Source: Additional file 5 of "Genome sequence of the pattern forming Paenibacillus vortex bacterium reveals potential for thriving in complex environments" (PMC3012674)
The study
The authors sequence and annotate the genome of P. vortex, a Gram-positive, spore-forming, flagellated soil bacterium that forms patterned colonies, and compare it with 500 other bacterial genomes. Movies of living colonies accompany the genome work to illustrate the swarming of this species.

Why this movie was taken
It tests extracellular material washed from plates containing swarming cells. The material was delivered by toothpick onto soft Mueller-Hinton agar (0.3% w/v) and allowed to soak in, and P. vortex was filmed on that agar. Transmitted light microscopy, no fluorescent marker; a single view, with no printed labels, clock or scale bar. A related figure, probably from this movie or a similar one, shows a branch of a colony at x50 and calls a dark spot the target of extracellular material; that this is the dark object here is likely but not certain. The exact limits of the soaked area are not marked. Frame interval and playback speed are not stated.

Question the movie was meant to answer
Does extracellular material from swarming cells affect a P. vortex swarm on soft agar, and if so, how?

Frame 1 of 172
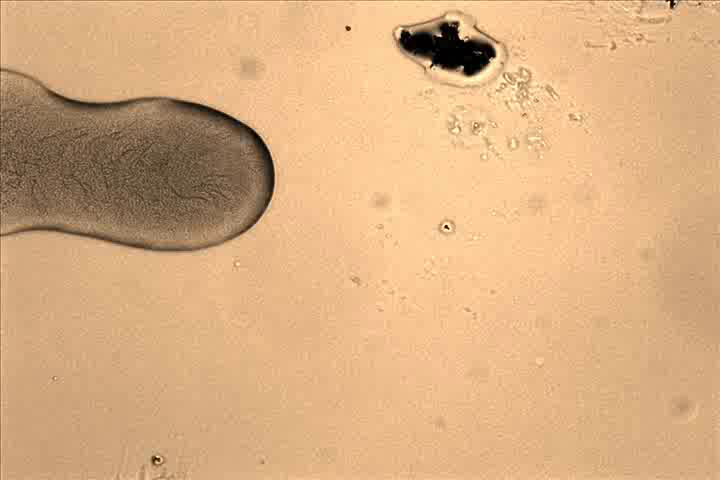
A Paenibacillus vortex swarm has reached the view as a single broad branch of many densely packed cells, its rounded tip pointing into agar that shows no swarm yet. In this species, flagellated rods swim collectively within a thin layer of fluid that the colony lays down on the agar, probably helped by secreted surfactant. Cells press against the edge of that fluid, and the branch advances as the edge gives way. The smooth, sharply outlined rim here fits such a liquid boundary held by surface tension, and the fine dark streaks inside are probably aligned groups of cells, too small to resolve singly in unlabelled transmitted light. One frame cannot show whether they are moving.

Ahead of the tip and off to one side lies a dark object, likely the target where extracellular material was applied, with scattered residue or disturbed agar beside it. The soaked-in material could carry signals, nutrients, surfactant or enzymes, and could also simply wet the surface. The experiment asks whether the swarm turns toward it, avoids it, speeds up, slows or ignores it. For now the branch shows no bend or outgrowth toward the object, so this is the baseline; its original heading matters for judging any later turn.

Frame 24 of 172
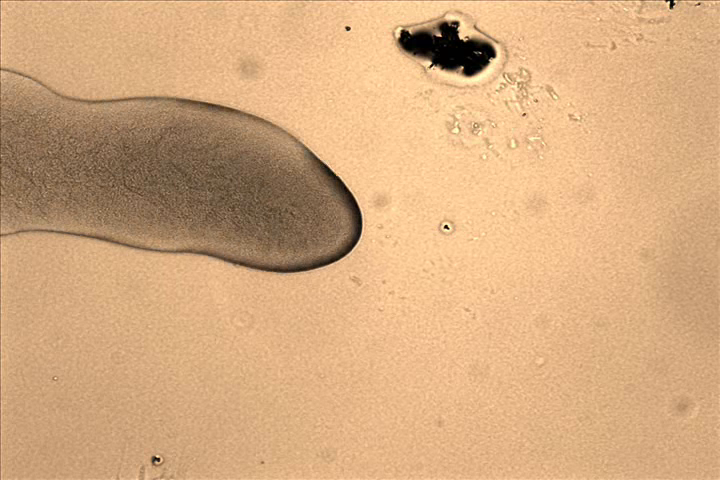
The swarm is pushing its fluid envelope forward at the tip, and the advance now veers away from the dark object. The tip gains nearly two-thirds of a branch width, while the older flanks farther back stay almost fixed, so cells are extending the boundary locally rather than spreading the whole branch. The streaks inside keep rearranging, which supports collective movement of aligned cells, though single cells remain unresolved.

The tip first creeps almost straight ahead, which closes the gap to the object somewhat, then advances faster as it turns and the gap almost stops shrinking. The flank facing the object flattens into a slope while the opposite side bulges outward, so the leading edge now gives way more readily on the far side. Cells may be sensing something diffusing from the target and biasing their swimming, or the soaked-in material may alter wetting and resist the fluid edge. Spontaneous wandering or uneven agar could also turn a branch, so this is early evidence against simple attraction, but not yet proof of repulsion.

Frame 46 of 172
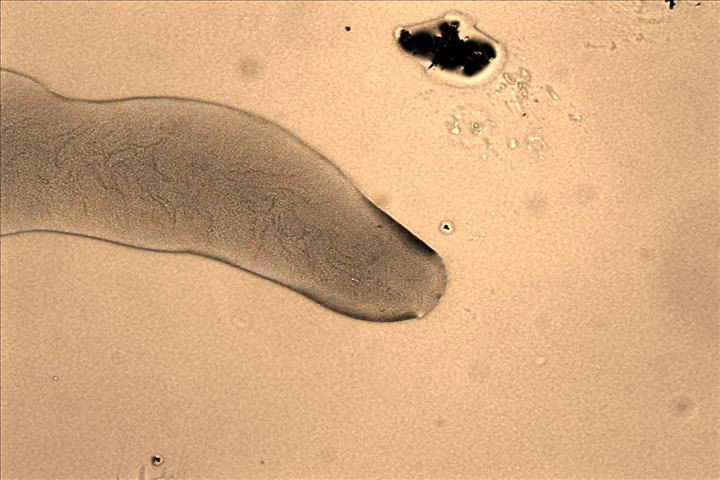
The swarm keeps veering away from the dark object, advancing by about two-thirds of a branch width. The tip ends about a quarter of a branch width farther from the object, although the flank facing it, now the nearest part of the swarm, edges very slightly closer. Nearly all new ground is won at the tip.

The advance is uneven. On meeting specks on the agar, the smooth rim lurches forward and breaks into a thin, ragged front with notches. It then creeps there before rounding up again and moving quickly once more at the end. The lurch and pale, thin edge suggest that the fluid wets the agar easily at that spot, while the notches suggest that parts of the edge are pinned until pressure from crowded cells, or surfactant, frees them. These specks stay in place as the swarm flows over them. The dark interior lightens, probably because the cell layer thins as it spreads.

The persistent turn strengthens the case for avoidance, but the snagging shows that local surface texture also shapes the path, so repellent sensing and altered wetting remain unresolved.

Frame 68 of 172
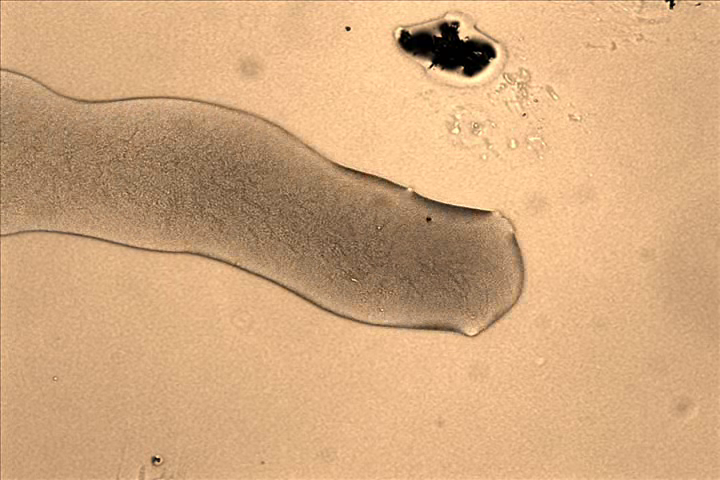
The swarm straightens and broadens: its veer away from the dark object stops, and the flank facing the object fills outward near the tip, slightly narrowing the gap. This movement weakens the simple repulsion reading, though no branch grows directly toward the object.

The tip advances about half a branch width, slowing to a stop. Early on, the near flank bows out abruptly onto a dark speck and engulfs it. At about the same time the older branch lightens sharply and the interior behind the tip darkens, so cells and fluid have probably surged forward from the rear. The front then breaks into thin lobes and straight, dark facets between catching points, before rounding up again. The facets are probably steep fluid edges held by pinning, while thin lobes slip past.

The engulfed speck drifts rearward by about a tenth of a branch width as the branch advances, while others inside hardly move. Local backflow along the flank, driven by swimming cells, probably carries it. The path so far fits wetting and pinning at least as well as chemical sensing.

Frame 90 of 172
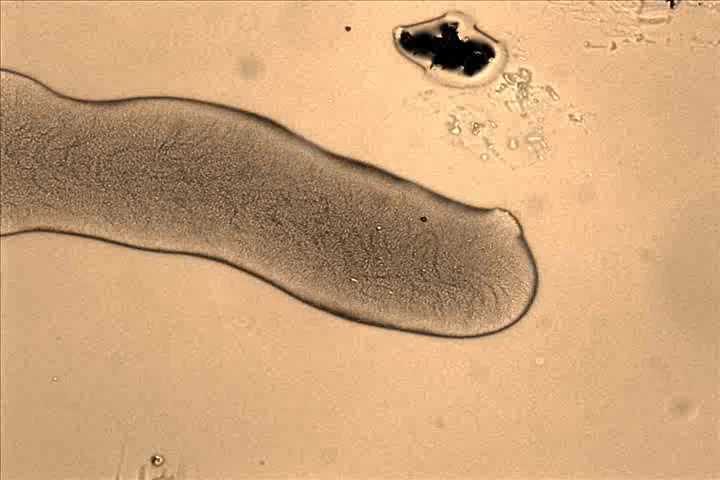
The swarm has nearly stalled: the tip stands still at first, then creeps forward by about an eighth of a branch width. The cells inside have not stopped, since their streaks keep rearranging, so the limit is probably the fluid edge and not a loss of motility. The older branch, which had paled, darkens again, so cells and fluid are probably refilling it from behind while the front is held.

The edge is relaxing from its catching points. The corner on the far side rounds off, and the notch on the flank facing the object smooths away as that flank fills slightly outward. The rim darkens along the tip and then both flanks, probably because fluid and cells build up and steepen the edge; sharper contrast late on may exaggerate this. Only the front corner nearest the object stays caught, as a pale, thin lobe, while the rest of the tip bulges past it.

The engulfed speck barely drifts rearward, fitting weak backflow. A slowdown near the object could mean inhibition by the soaked-in material, but pinning explains it as well, and the swarm shows neither a clear turn toward the object nor a retreat.

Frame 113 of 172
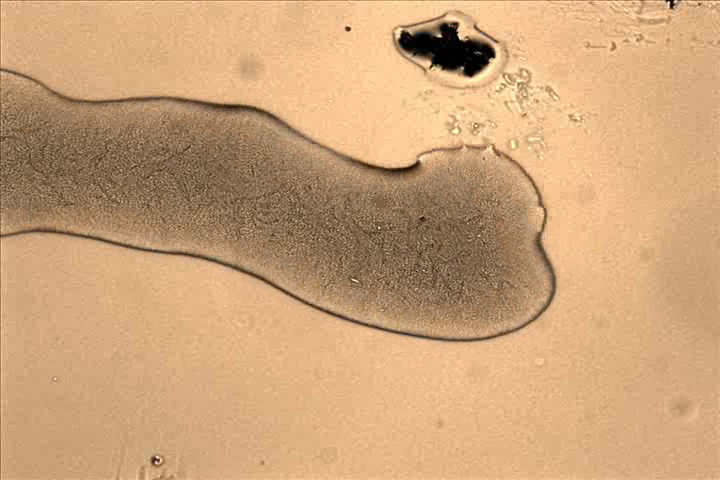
The swarm now redirects toward the dark object: cells break out through the flank facing it and build a broad lobe there. Meanwhile the old tip keeps its slow creep, gaining about an eighth of a branch width, and comes to rest only at the end. A thin, pale lobe first escapes behind the caught front corner. The steep, dark edge between the two then gives way, and they merge into one rounded front. After a slower spell, this front advances again to the nearest residue, where it breaks into fine notches. It has covered about two-fifths of a branch width and cut the gap to the object by just over a third.

The dark interior behind the lobe suggests that cells gather there to feed it, although the engulfed speck hardly moves, so there is little net flow where it sits.

The earlier leaning toward avoidance now looks wrong, at least at this range. Cells may be attracted by diffusing material, or soaked-in surfactant may let the fluid edge yield more easily on this side. Chance depinning is also possible, since the lobe began beside a caught corner.

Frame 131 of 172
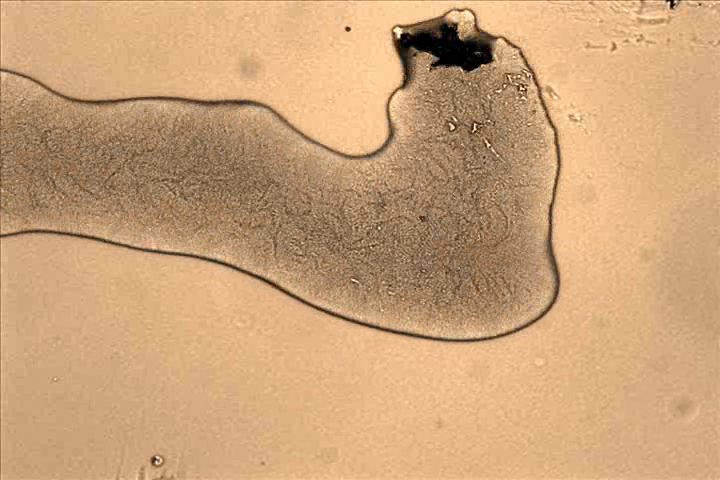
The swarm reaches the dark object and surrounds much of it, while its original tip hardly moves. Cells and fluid have therefore been committed to the new lobe. The lobe first creeps through the nearest residue, which notches its rim only briefly, then accelerates. A narrow bridge joins the object's pale border, widens quickly, and the front runs up along the object's sides.

The pale border is probably a fluid meniscus, so once the two liquids touched, capillary merging could have pulled the edge in, with swimming cells following. Streaks soon fill the bridge, showing that cells did enter. The older branch lightens, probably because its layer thins as the lobe draws from it, yet the engulfed speck and residue stay nearly fixed, so they may be stuck to the agar.

Capillarity may explain the final jump, but not easily the directed approach before contact. That makes chance depinning less likely and favours attraction or easier wetting by the soaked-in material, which this movie cannot separate.

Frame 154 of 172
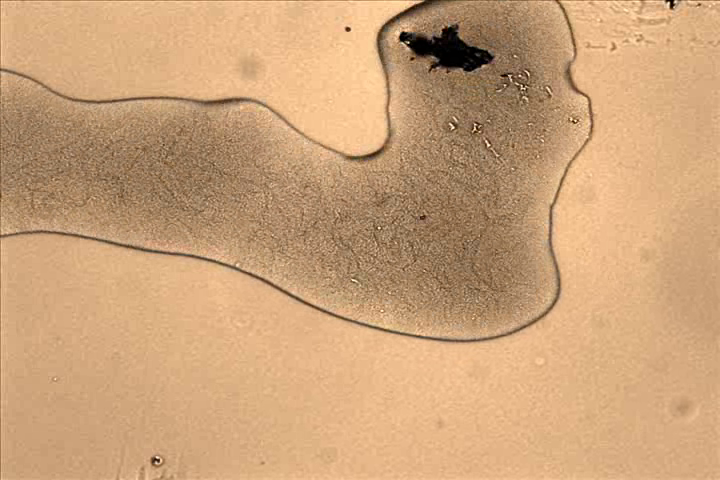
The swarm engulfs the dark object and keeps going, so the target is neither a barrier nor a stopping point. The front first rounds the side nearer the residue and passes out of view beyond the object. The opposite corner stays caught on the object's edge until late, then springs free into a smooth, rounded rim. Meanwhile the flank pushes a smaller lobe over nearby residue, quickly at first and then more slowly, leaving a notch where the edge is probably pinned.

The layer around the object darkens and fine streaks persist, so cells are probably moving in and thickening it, while the original tip stays fixed. Capillary merging alone would not easily carry the swarm beyond the object, so continued pressure from cells and fluid is likely. Moving past the object does not rule out attraction, since the material may have spread, but the advance on several sides also fits easier wetting of soaked agar.

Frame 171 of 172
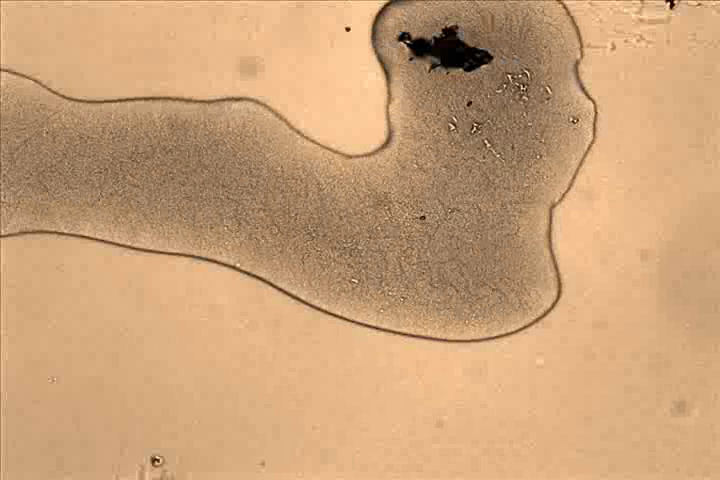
The swarm now holds the ground it took around the dark object. The rim beside the object and the lobe over the residue bulge out only by a few hundredths of a branch width, and the original tip stays put; the front beyond the object is out of view and could still be moving. Fine streaks keep rearranging, so cells are still moving within a nearly fixed fluid edge. They look fainter late on, but image contrast changes too, so that is not evidence of slowing.

A small dark fragment beside the object, probably shed from it, reveals flow inside the layer: it drifts about a third of a branch width toward the older branch, against the direction in which the lobe grew, then turns part of the way back. Swimming cells probably push it in local, changing currents, whereas a steady supply stream would carry it one way. The long-engulfed speck does not move, which fits its being stuck to the agar.

Overall, the swarm first veered away, then grew onto and past the target. This favours attraction or easier wetting over lasting repulsion, but one branch cannot separate them. Chance is not excluded by this movie alone, though in earlier work toothpick marks without extract or medium did not have the dispersing effect of extract (PMC2268691).

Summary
The *P. vortex* swarm advances as a crowd of motile cells confined in a thin fluid layer. Its streaks keep rearranging even when the boundary is still, so advance depends on where the fluid edge yields as well as on motility. Crowded cells, fluid supply and probably secreted surfactant drive the edge; specks and residue appear to pin it. No clock is given, so times are frame numbers.

From frames 1 to 46 the tip advanced and veered away from the dark object, while older flanks stayed almost fixed. By frame 68 it had straightened, broadened and halted; it then only crept, and stopped near frame 112. Between frames 90 and 113 cells broke out through the flank facing the object and built a new lobe. This lobe touched the object's border near frame 125, surrounded much of it by frame 131 and passed it by frame 154. By frame 171 the visible edge was nearly fixed again, with cells still moving inside.

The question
The movie answers this partly. The swarm ended by growing onto and past the probable target: the old tip slowed to a creep (frames 68–112), a lobe turned toward the object (frame 113), reached it (about 125) and engulfed it (154). This fits extracellular material promoting local expansion, and argues against a barrier or lasting repulsion. However, the swarm first veered away (frames 24–46), so attraction was not evident at longer range. One branch, no untreated control in the movie and unmarked soaked limits leave chance possible here. Other evidence makes chance less likely: in the companion movie with two marks (Additional file 6), a branch also sends thin, pale lobes toward and over both, and in earlier work toothpick marks without extract or medium did not have the same effect (PMC2268691). Sensing of a diffusing signal or nutrient cannot be separated from easier wetting. The earlier study also left this open, but found detergent activity in the extract, which fits easier wetting. Capillarity may have helped at contact.

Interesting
1. The older branch lightened while the tip advanced quickly (frames 1–55), darkened while it was held (66–90), and lightened again as the flank lobe grew (113–150). The agar stayed equally bright, so cells and fluid behind the front probably act as a reserve that growth draws down and stalling refills. The brightness change is clear, but the transfer, and any competition between old tip and new lobe, is a guess. Tracking labelled cells and measuring layer thickness while blocking one front would test it.

2. The edge snagged on specks and residue, forming notches and thin lobes, and the turning lobe began behind a caught corner. Surface defects may help decide where branches form. Pinning is likely; its role in steering is uncertain. Patterned defects on untreated agar, with and without added surfactant, would test this.

3. An engulfed speck drifted rearward and then stopped, and a fragment near the object moved toward the older branch and partly back. Cells probably drive local, changing currents that carry cargo and could spread the soaked-in material. Movement is clear, but the cause is moderately certain. Tracer beads with motile and non-motile strains would test it.

